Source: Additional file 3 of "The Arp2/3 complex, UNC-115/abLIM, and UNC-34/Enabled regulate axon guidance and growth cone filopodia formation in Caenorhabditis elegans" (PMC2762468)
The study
The authors use C. elegans mutants to ask what several actin-modulating proteins do in axon guidance and in the shape and behaviour of growth cones in living animals. One is UNC-115/abLIM, an actin-binding protein.

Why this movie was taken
It is one of a set of time-lapse movies of VD motor axon growth cones in wild type and single mutants. This animal carries unc-115(ky275), a null allele. It is an early L2 larva, anaesthetised with muscimol on an agarose pad. An unc-25::gfp transgene labels the VD/DD motor neurons (green). Growth cones were filmed by wide-field fluorescence as they migrated between the ventral and dorsal muscle quadrants. There is one panel, with one image every 120 s; the stated duration is 24 min and the printed clock runs from 0.0 to 22.0 min in the usable frames. Scale bar 5 µm. The authors scored dynamic projections from the growth cone less than 0.5 µm wide as filopodia. The orientation of the animal in the frame is not stated.

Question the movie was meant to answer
How do the shape, protrusions and position of a growth cone lacking UNC-115 behave over time?

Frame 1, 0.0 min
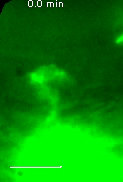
A VD motor neuron lacking UNC-115 is sending its axon from the ventral nerve cord toward the dorsal cord, and its growth cone is caught partway. The neuron fills with GFP from the unc-25 promoter, so the signal shows cell shape rather than actin. The saturated mass is probably the VD cell body with neighbouring cord neurons and axons. A thin, slightly bent axon leaves it, running about 4 µm to the growth cone, so the direction away from the mass is presumably dorsal.

VD growth cones crawl between the epidermis and its basal lamina, steered by cues such as UNC-6/netrin, which repels them from the ventral side. Actin polymerisation pushes out filopodia and lamellipodia, while adhesion and actin turnover decide which persist. UNC-115/abLIM binds actin filaments and is thought to act downstream of Rac, so the movie probes which behaviours survive without it.

At this moment, the growth cone is spread crosswise to its path, about 4 µm wide and 2 µm deep, with brighter, probably thicker, lobes on either side of a dimmer, rounded leading edge. So the mutant can still form a broad growth cone. No slender filopodium is clearly resolved, though wide-field haze could hide faint ones. A GFP-labelled process farther out probably belongs to a neighbouring commissure.

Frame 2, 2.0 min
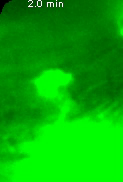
The growth cone holds its place without clear advance, and its body now looks fuller and more compact. It is still nearly 4 µm across, but its GFP-filled area reaches about 3 µm back along the axis, where only a dim neck showed before. The leading edge has gained no ground relative to the ventral mass.

Cytoplasm may be gathering into the centre of the growth cone as its margin rounds up, a common feature of a pause. However, the surrounding tissue and the cord neurons brightened too, so a shift in focus or exposure explains at least part of the filling.

One flank ends in a blunt lobe and the other in a short point well under 1 µm long, too small to call a filopodium with confidence. Without UNC-115 the cell therefore still keeps a broad, irregular margin, but this interval does not show a sustained protrusion. The axon looks bent behind the cone, with no sign of detachment.

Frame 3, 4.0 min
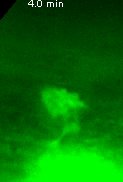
The mutant growth cone keeps remodelling its margin without clearly travelling dorsally. The flank that ended in a blunt lobe now tapers into a point about 1 µm long, angled sideways and slightly back toward the ventral cord, while the short point on the opposite flank has given way to a blunt corner. Local actin assembly at one edge and withdrawal at the other would explain this swap, so such turnover probably does not require UNC-115. The point narrows from a broad base, so it is at best a doubtful filopodium.

The cone and cord neurons shifted together in the frame, so that displacement is not retraction. With less saturation, the cone is still about 3 µm deep, which supports the rearward filling noted earlier, but its rounded, compact outline was exaggerated: the leading edge is angular and stepped. Behind it, the axon shows a small swelling at its bend, joined to the cone by faint strands, perhaps trailing membrane or a thin sheet.

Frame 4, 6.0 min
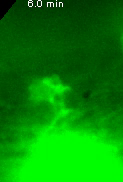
The mutant growth cone is redistributing its volume sideways rather than advancing. Its GFP signal, fairly even before, now separates into a bright oblique ridge along the leading side and a dimmer, broad sheet on one flank. Because soluble GFP fills the cell, the ridge is probably thicker cytoplasm and the sheet a thin lamella, so flat membrane can still spread without UNC-115. Sharper focus may account for some of this contrast.

Measured against the axon, the pointed flank has drawn in by roughly 0.9 µm while the sheet's flank reaches about 0.5 to 0.8 µm farther out. Withdrawal on one side with spreading on the other would explain this, but the strands behind the cone lean the same way, so a slight tilt of the tissue may contribute. The sideways point now ends the ridge, shorter and blunter, while a small rounded lobe rises from the leading edge. Neither is a clear filopodium. The leading edge gained no ground on the cord.

Behind the cone, the two strands border a dark gap and meet at the axon's bend, which favours persistent membrane links over haze. The swelling there is brighter, with a short sideways spur, possibly a small protrusion from the axon shaft. The rearward filling described earlier now looks less like a solid thickening.

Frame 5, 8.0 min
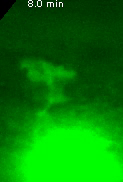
The growth cone is widening sideways, with at most slight dorsal progress. The flank point that had shortened now reaches out as a blunt arm, about 2 µm long and nearly 1 µm thick. That is too thick to score as a filopodium, but it is the clearest outgrowth so far, so local actin-driven protrusion probably persists without UNC-115.

On the opposite flank, the broad sheet has divided into a short forward process and a rear lobe around a dim notch, as if the membrane between them had thinned or withdrawn. The cone now spans roughly 5 µm.

Its leading edge is farther from the cord, but the axon's bend shifted almost equally, leaving perhaps 0.3 µm of gain. The neck has lengthened mainly because the cone's rear margin moved forward. A dim web fills the former gap behind the cone, supporting a thin sheet there. The bend keeps its spur, while another swelling nearer the cord may simply have emerged from weaker glare. Overall dimming prevents reading volume from brightness.

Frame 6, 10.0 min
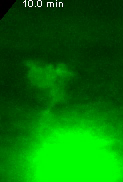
The growth cone is folding back its sideways outgrowth and part of its front while its sheet fills in behind, so it makes no dorsal progress. Allowing for a sideways shift shared with the axon's bend, the arm has lost about 0.5 µm and now tapers to a point, while a rounded lobe has risen at its base, set off by a small cleft. Actin assembly has probably moved from the arm's tip to this lobe, so the arm looks like a transient probe rather than a committed turn.

Elsewhere the leading margin has drawn back by about 0.4 µm on average relative to the axon. The short forward process on the opposite flank stays out, so it and the new lobe now project beyond the retreating margin between them. The process is still too broad-based to call a filopodium.

On that same flank, GFP now fills the notch and the rear margin has bulged at least 0.5 µm back toward the cord, shortening the neck again. The sheet can therefore probably re-spread within two minutes without UNC-115, although softer focus could blur a notch closed. Spreading at the back while the front retreats fits a redistribution of membrane rather than a forward step. The bend's spur has faded, by withdrawal or defocus, and the dim web still joins cone and axon.

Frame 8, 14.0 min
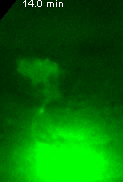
The growth cone has largely withdrawn its sideways arm and consolidated into a compact, fan-shaped sheet. The change had begun by 12 min, when the arm's bright shaft had already given way to a broad forward lobe; a second lobe stood on the opposite flank, and the margin between them was notched. By 14 min the notch is nearly full. Relative to the axon, the arm's bright part is nearly 1 µm shorter, yet a faint trace still reaches to within about 0.5 µm of its old tip. This supports the arm as a transient probe, but suggests that a thin remnant stays behind.

On the opposite flank, the sheet has filled out to the tip of the short process and absorbed it, so that process probably guided or preceded lamellar spreading there.

The leading edge averages about 0.25 µm farther from the cord than at 10 min, mainly because the margin between the lobes filled. That only recovers part of the ground lost since 8 min, and the foremost tips gained about 0.1 µm, so this is reshaping rather than a clear dorsal step. The rear lobe has narrowed. No clear filopodium is visible.

Strands again border a dark gap behind the cone, so the link persists. The compact bright spot on the axon is not the bend itself but the swelling roughly 1.4 µm nearer the cord, seen at 4 and 8 min and now sharper, probably through focus and weaker glare.

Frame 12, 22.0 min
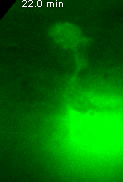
The growth cone lacking UNC-115 has rounded into a compact disc and remains partway to the dorsal cord. Most of its large displacement in the frame is shared by the axon and cord neurons. Measured against the axon, its leading edge gained only about 0.4 µm in eight minutes, most of it by 20 min and close to the measurement error, so any dorsal advance is slow.

The cone body narrowed from about 4 to 3.3 µm, mostly because the flank that once bore the arm drew in. By 18 min the sheet there had withdrawn, exposing a slender point that brightened and thickened by 20 min and now tapers over about 1 µm. Its tip stayed where the faint trace lay at 14 min until 20 min, then drew back about 0.3 µm. The process is therefore probably an anchored remnant left by the retreating lamella and refilled with cytoplasm, rather than a fresh outgrowth. Its outer part measures about 0.5 to 0.65 µm, blur included, so it is borderline for a filopodium. Wild-type VD filopodia average about 1 µm and 5 min [PMC4302909], so its length and persistence are not unusual.

Behind the cone, two strands and a brief side twig at 18 min have given way to one continuous strand beside a dim web, suggesting that the neck is consolidating into axon. The swelling nearer the cord persists but is dimmer, perhaps from focus.

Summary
A VD motor neuron lacking UNC-115 extends its axon from the ventral cord, and its growth cone samples the tissue partway to the dorsal cord. In growth cones generally, actin assembly extends the margin, while adhesion and turnover decide which protrusions last. Soluble GFP shows the cell's outline here, not its actin.

The cone began spread crosswise at 0 min and was an angular sheet with a short flank point by 4 min. At 6 min that flank had drawn in; by 8 min it bore a blunt arm and the cone spanned over 5 µm. At 10 min the arm was shortening and the leading margin had drawn back about 0.4 µm. By 12 min the arm's shaft was gone, and by 14 min the cone was a compact fan. The sheet then withdrew around a thin flank process, seen from 18 to 22 min beside a disc about 3.3 µm wide. At 24 min the cone had squared off again to nearly 4 µm, taking in most of the process. It stayed joined to its axon throughout. Relative to the axon, its leading edge advanced about 0.4 µm from 14 to 24 min, but under 0.5 µm overall from 4 min.

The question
The movie answers this partly. Without UNC-115, this growth cone still spreads a sheet and remodels its margin within 2–4 min. Its protrusions are mostly short, blunt and broad-based, up to about 2 µm long. None is clearly under 0.5 µm wide; the process at 18–22 min is borderline, with its outer part at about 0.5–0.65 µm.

The wild-type movie of the same set, measured the same way, shows slender processes about 0.4–0.5 µm wide and several µm long, so the imaging can resolve such filopodia. That cell may be unusually protrusive: wild-type VD filopodia average about 1 µm [PMC4302909]. It also barely advanced for its first 14 min, then moved more than 2 µm in the next 8 min, so a pause like the mutant's is not by itself a defect. The pattern is compatible with reduced filopodia, but one animal of each genotype cannot show that UNC-115 loss causes it. The 16 min image repeats the 14 min one, so that time point is missing.

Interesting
1. One flank protrudes at 4 and 8 min, and the later process there is probably what its retreating sheet left behind: from 14 to 20 min its tip stayed within about 0.1 µm of one place. A local adhesion might hold that site. Confidence is moderate for the fixed tip, low for adhesion. Imaging F-actin and adhesion markers in many cones could test it.

2. Strands and a dim web span from the cone to the axon's bend, and one strand dominates by 22 min. The bend may be an adhesion point where a broad neck consolidates into axon. I am moderately sure of the links, less sure of consolidation, since focus varies. Confocal stacks with membrane and microtubule markers would help.

3. The cone rounds up at 22 min but is angular again at 24 min, so the rounding is a passing shape, not lasting collapse. It may belong to a pause, a physical boundary, or light or anaesthetic stress. Longer, low-light imaging with muscle and epidermal markers, with and without muscimol, could separate these.

